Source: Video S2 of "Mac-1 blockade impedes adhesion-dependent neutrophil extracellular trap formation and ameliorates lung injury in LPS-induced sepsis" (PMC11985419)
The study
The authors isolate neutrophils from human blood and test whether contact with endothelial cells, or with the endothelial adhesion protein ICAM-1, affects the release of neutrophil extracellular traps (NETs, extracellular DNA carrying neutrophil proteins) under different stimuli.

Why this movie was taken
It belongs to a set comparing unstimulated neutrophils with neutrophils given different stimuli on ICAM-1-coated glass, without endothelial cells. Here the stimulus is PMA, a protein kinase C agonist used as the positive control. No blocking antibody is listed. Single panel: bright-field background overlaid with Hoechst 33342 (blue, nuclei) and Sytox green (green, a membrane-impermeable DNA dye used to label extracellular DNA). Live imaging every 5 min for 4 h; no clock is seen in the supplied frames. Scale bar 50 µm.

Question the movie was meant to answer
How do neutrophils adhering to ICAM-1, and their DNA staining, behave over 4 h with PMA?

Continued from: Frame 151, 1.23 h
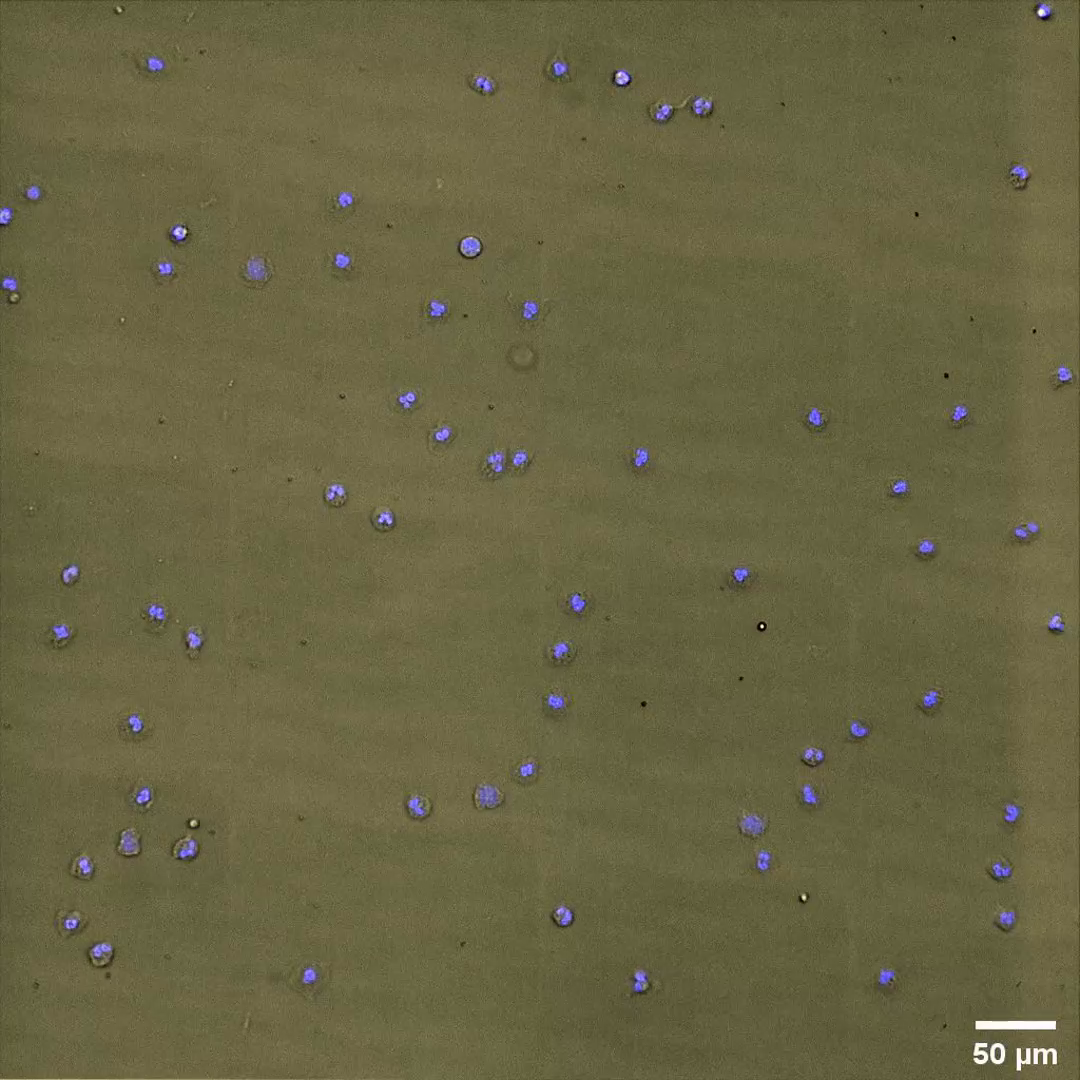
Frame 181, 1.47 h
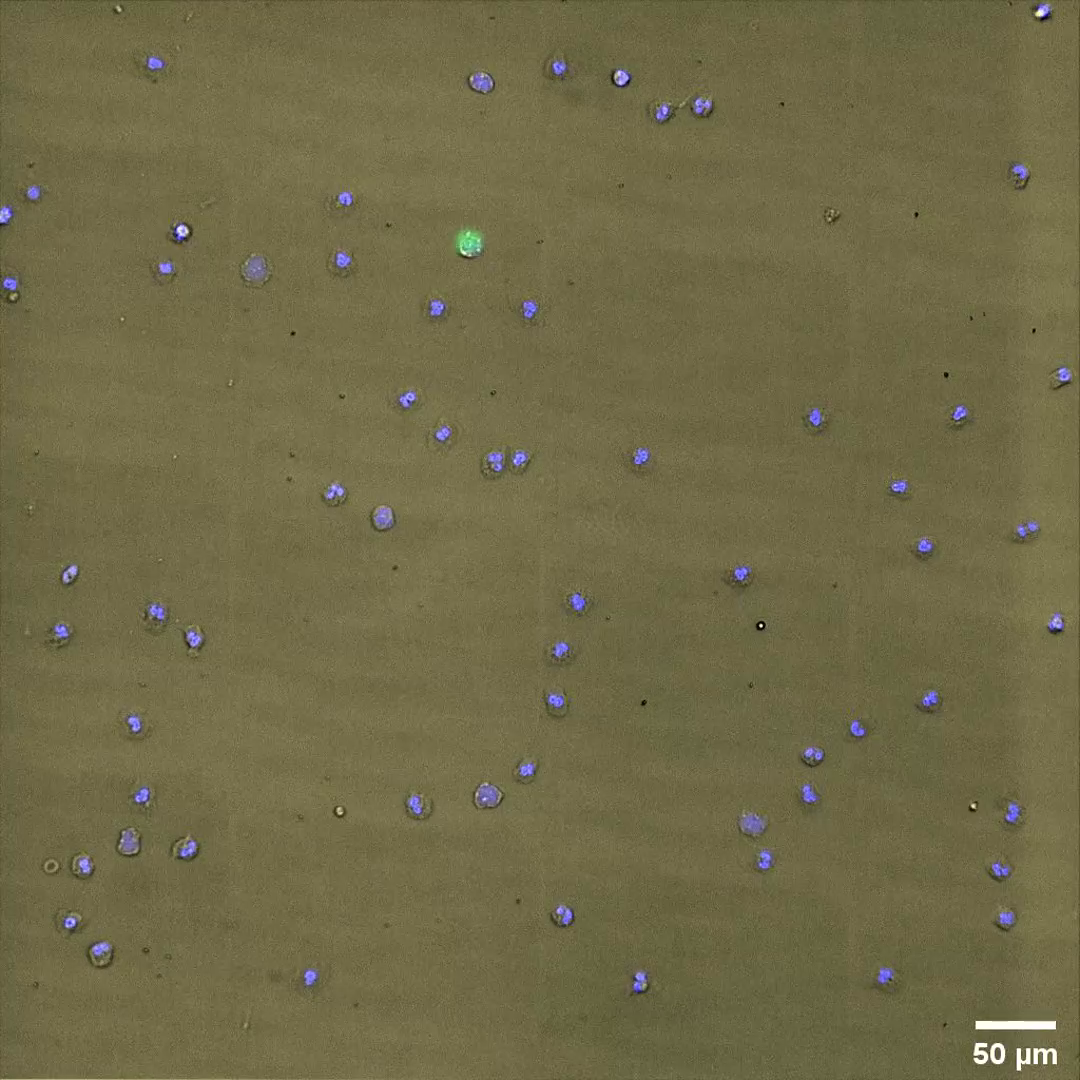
The first resident neutrophil has lost its plasma membrane barrier: the rounded cell with swollen chromatin becomes strongly Sytox-positive between about 1.43 and 1.47 h. It stayed swollen and Sytox-negative for roughly 15 minutes or more, then changed within one frame interval, so decondensation clearly precedes rupture. In other work, swelling chromatin presses on a membrane whose cytoskeleton has been dismantled; the earlier rounding fits that, but the force is not measured here. Sytox fills the cell and extends slightly past its former edge with a ragged border, suggesting DNA is starting to escape, though glare may contribute. Hoechst fades there, probably because Sytox competes with or quenches it.

Two more neutrophils merge their lobes into diffuse nuclei, bringing the total to about seven of fifty. The other swollen cells remain Sytox-negative, and two now have rounder, clearer outlines, probably approaching the same stage. Most neighbours keep condensed, lobed nuclei, so each cell still runs on its own timing.

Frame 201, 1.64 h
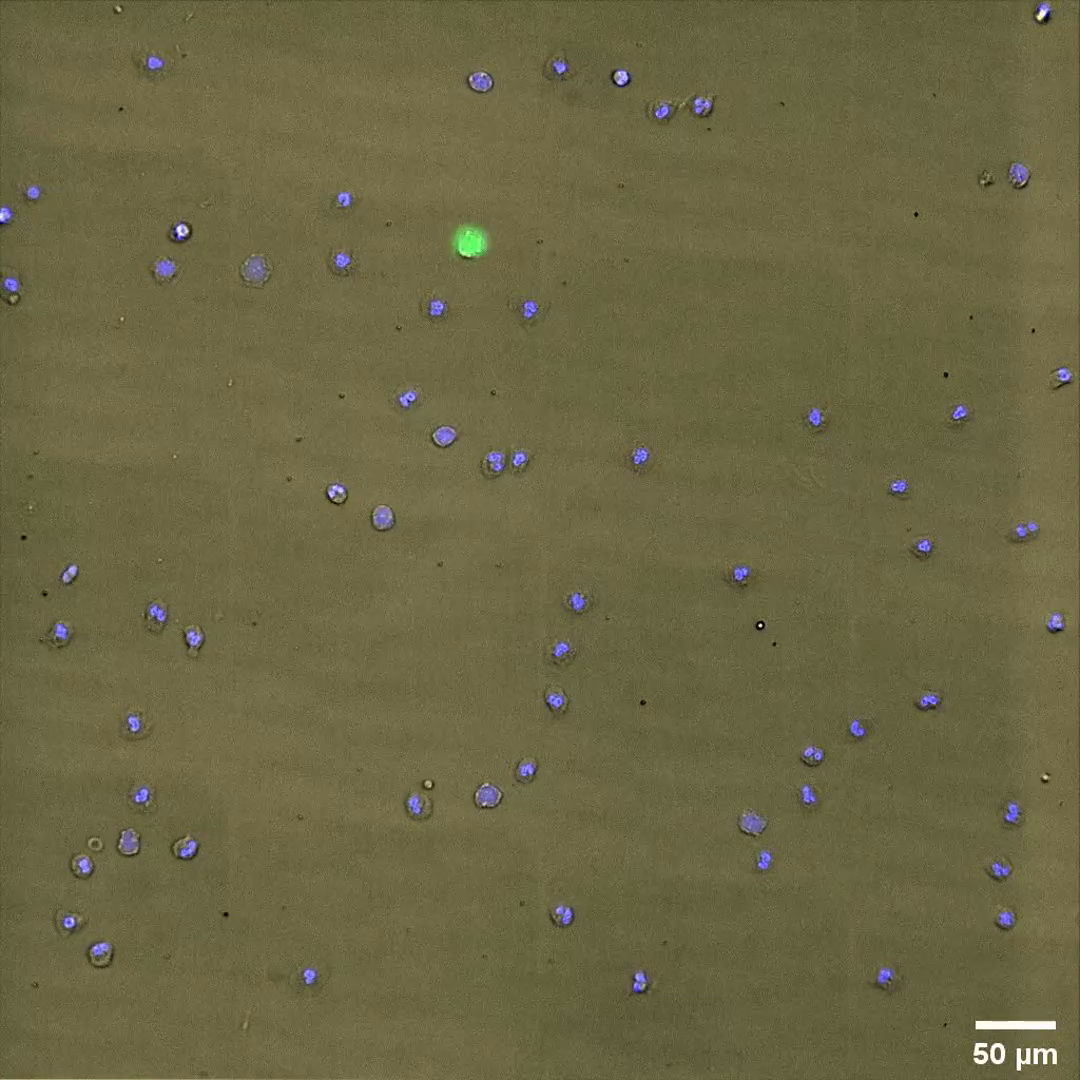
The ruptured neutrophil is admitting more Sytox, but its DNA has not spread into a large web. Its signal jumps between about 1.53 and 1.55 h, filling in the patchy stain, then stays nearly steady. The soft halo is only slightly wider, about 20 µm across, so the chromatin remains mostly where the cell stood. More dye probably reaches DNA through a widening membrane breach, with further unfolding possible; glare could explain the wider edge.

Two more neutrophils clearly lose their separate lobes and a third probably does, bringing the total to about nine or ten of fifty. In one, Hoechst becomes diffuse by 1.55 h and the outline is round and sharp by 1.64 h, so chromatin loosens before the cell rounds up. Another rounds while its lobes are still visible, so this order may not be fixed. All these cells remain Sytox-negative, including ones swollen for some 25 minutes, so the delay from decondensation to rupture varies between cells.

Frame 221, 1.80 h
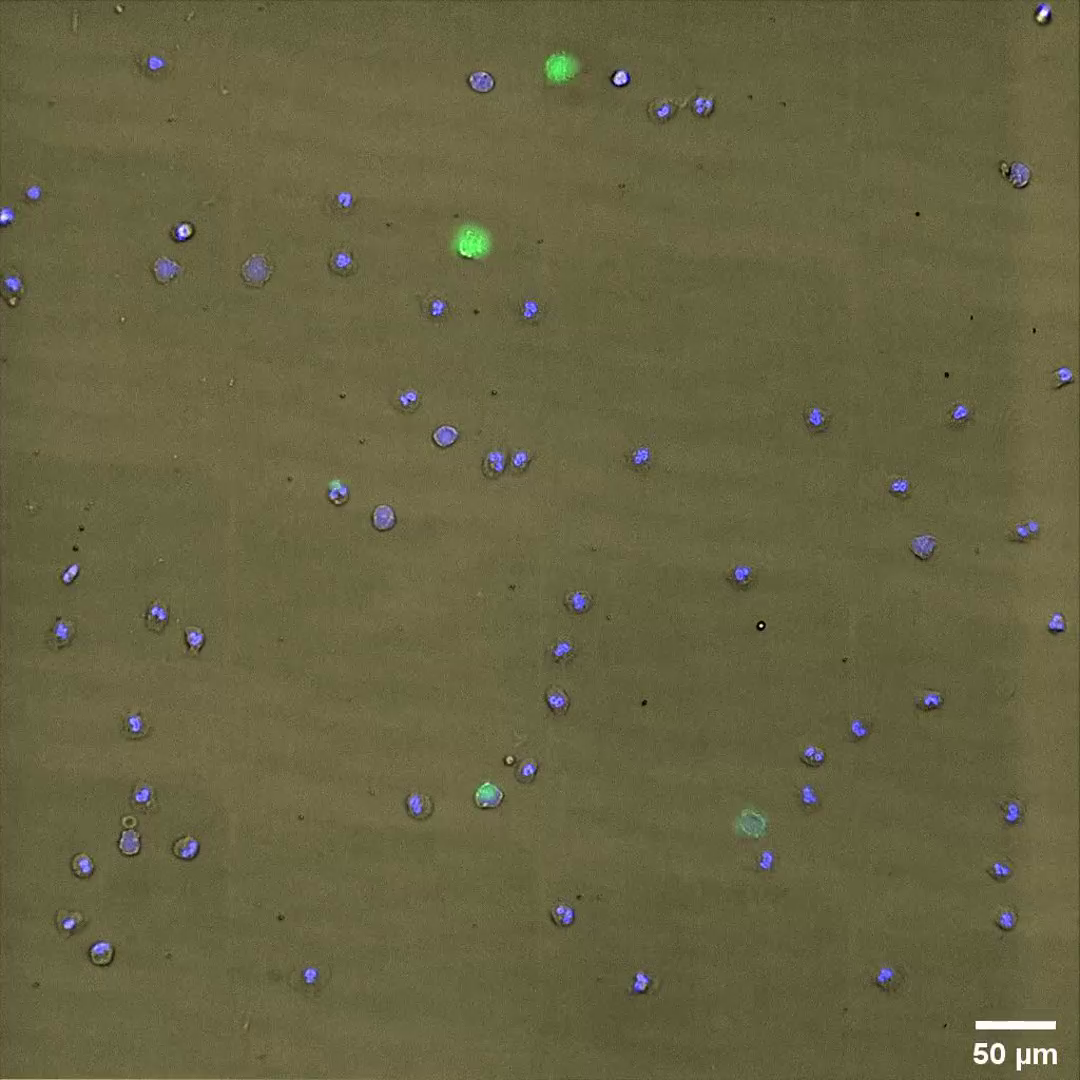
More neutrophils are crossing from chromatin decondensation to membrane failure, in different ways. The neutrophil near the upper edge keeps a compact, Hoechst-bright nucleus until 1.69 h, yet is strongly Sytox-positive by 1.72 h. The long swollen stage seen in the first ruptured cell is therefore not universal; either swelling and rupture followed in quick succession, or this cell died by another lytic route.

At 1.80 h two already swollen neutrophils first admit Sytox. One stains mainly on one side while Hoechst persists elsewhere, probably because dye enters through a local breach; the other has a weak, fuzzy stain reaching past its margin, suggesting early DNA escape. A rounded cell gains a small Sytox patch at its edge with lobes still visible, which could be a local leak or an attached DNA fragment.

Two more nuclei become diffuse, so decondensation is still recruiting cells. Several older swollen cells remain Sytox-negative, and most neutrophils still have condensed lobes. The first ruptured cell's halo widens only slightly, so its DNA still stays local.

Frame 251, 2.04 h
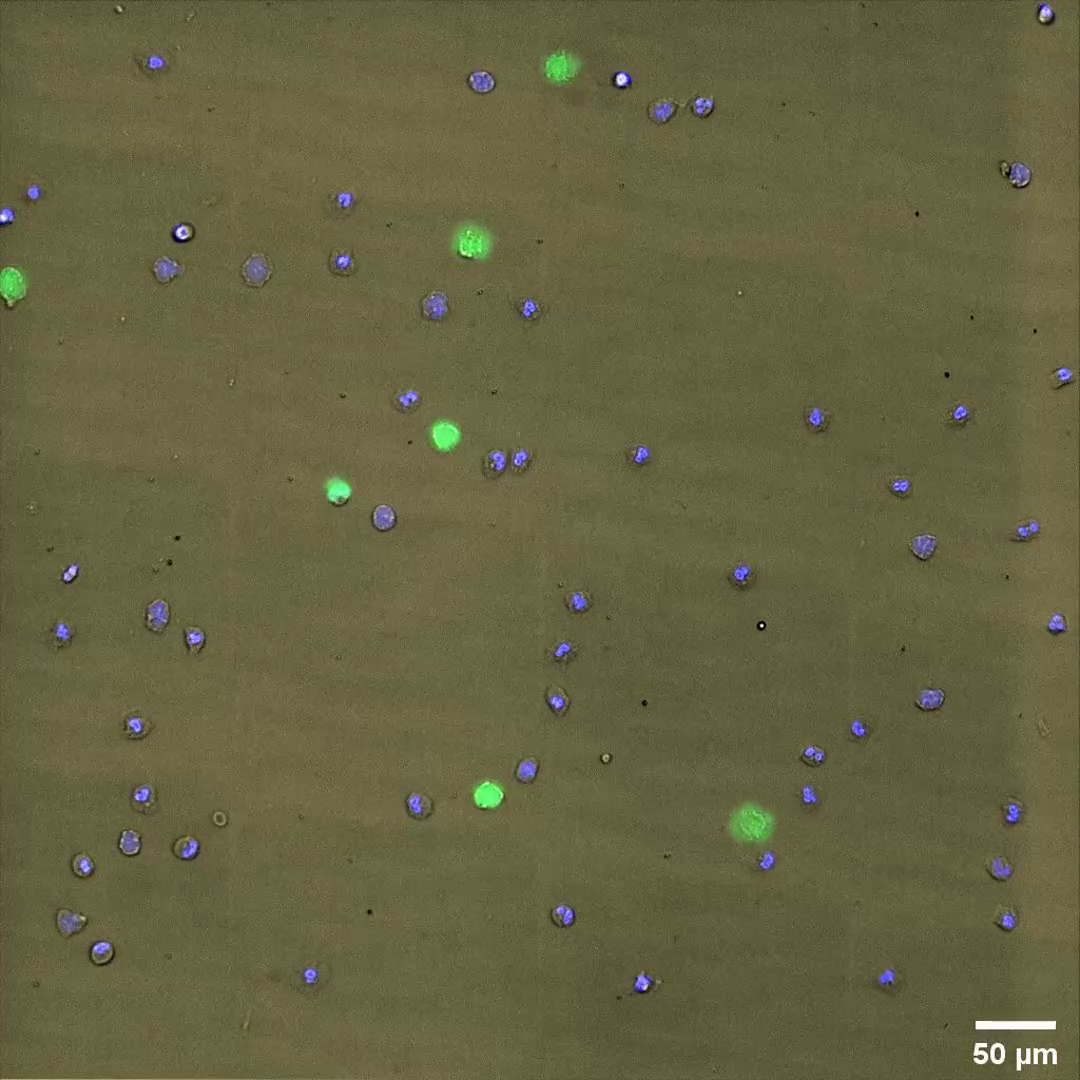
Membrane failure is spreading through the population: about seven of fifty neutrophils are now Sytox-positive. The two that had just begun leaking stain strongly by 1.88 h, when an already swollen, rounded cell also first admits dye. The left-edge neutrophil follows by 1.96 h, although its nucleus was still compact at 1.80 h, so its swelling and rupture were probably close together.

The small Sytox patch on the rounded, lobed cell expands over most of its body, which favours a local leak over the attached DNA fragment suggested earlier. Rupture has different outcomes: some cells keep their stained DNA within roughly their own outline, whereas the weakly stained, fuzzy one becomes a cloud about 30 µm across. That cloud fits NET-like release, probably of more fully decondensed chromatin.

About six more nuclei have become diffuse, so decondensation is recruiting cells faster than they rupture. Several older swollen cells still exclude Sytox, and many neighbours remain lobed.

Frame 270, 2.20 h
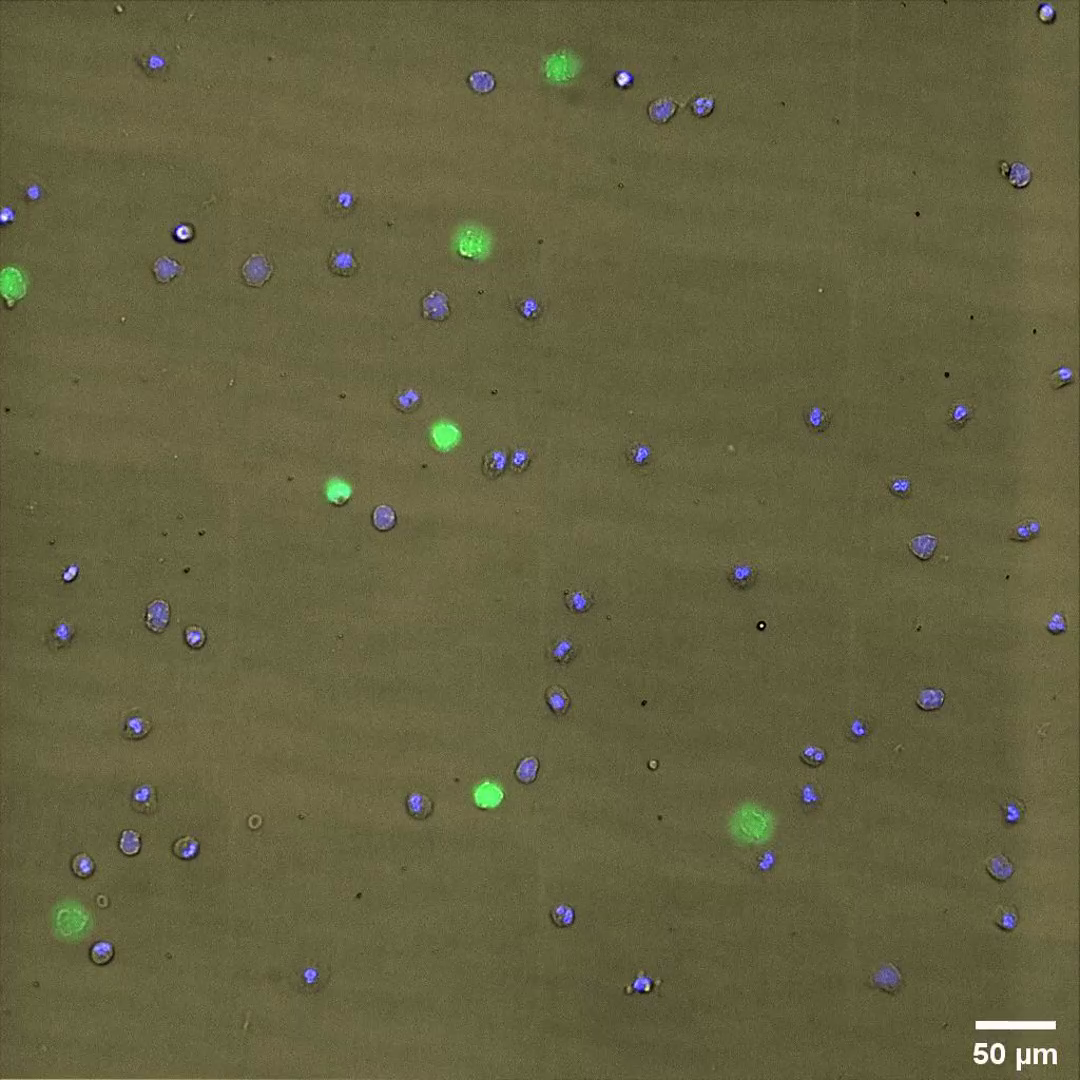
The neutrophils continue to pass from chromatin decondensation to rupture one at a time. The already swollen neutrophil near the lower left still excludes Sytox at 2.09 h, but by 2.13 h it is a faint Sytox cloud about 25 to 30 µm across, wider than the cell was. Its DNA therefore expanded within one five-minute sampling step of membrane failure; only one exposure shows the cloud, so whether it is still growing is not yet known. This cell was flat and irregular, so rounding up is not required before rupture. Its faint spread resembles the earlier fuzzy cloud and fits dilute, decondensed, NET-like DNA. A ring-like body appears beside it in the same exposure, but a similar ring is already drifting past intact neighbours, so debris is more likely than membrane shed by this cell.

Two more nuclei, both near the lower right, become diffuse, one between 2.09 and 2.13 h. Another neutrophil loses its tail and rounds while its nucleus stays compact, again showing that the order varies. About eight of fifty are now Sytox-positive; the earlier ruptured cells stay nearly unchanged, and many older swollen cells remain sealed.

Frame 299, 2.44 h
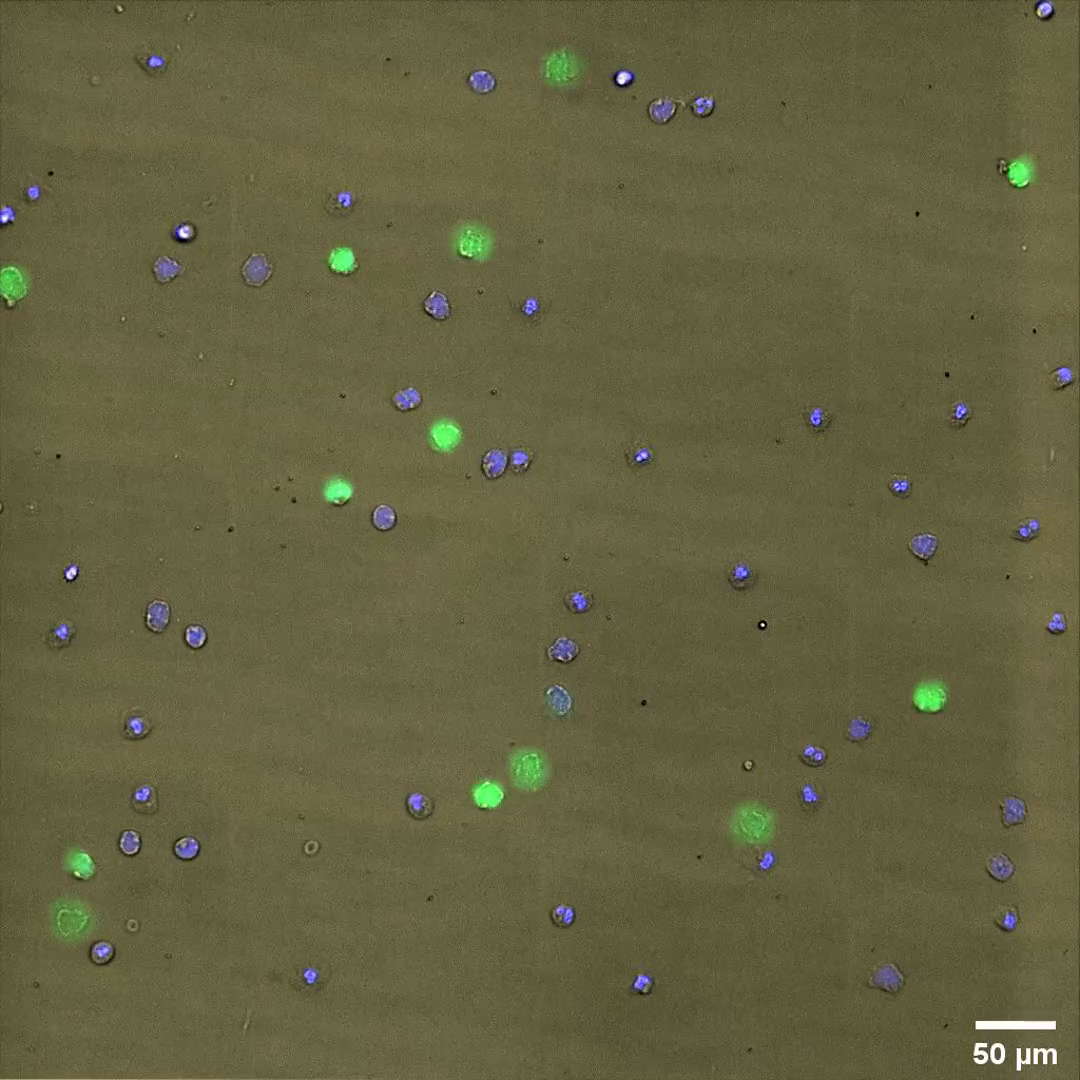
Membrane failure has accelerated: about six more neutrophils admit Sytox in 15 minutes, bringing the total to about fourteen of fifty. Four first stain in the same frame, at 2.24 h, but they are widely separated, so each probably reached its own threshold rather than being triggered by a neighbour's DNA.

Three of these four were already swollen. One becomes a dim, fuzzy cloud about 27 µm across almost at once, fitting NET-like release, while the other two brighten but stay closer to cell size. The fourth, near the upper left, still had a compact nucleus at 2.20 h. A cell near the centre shows such a short route in more detail: its nucleus widens, becomes diffuse and faintly admits Sytox by 2.40 h. This supports rapid decondensation followed by rupture, at least in some cells; its persistent Hoechst suggests a small leak.

About four other nuclei become diffuse but remain Sytox-negative, so decondensation is still supplying cells for later rupture.

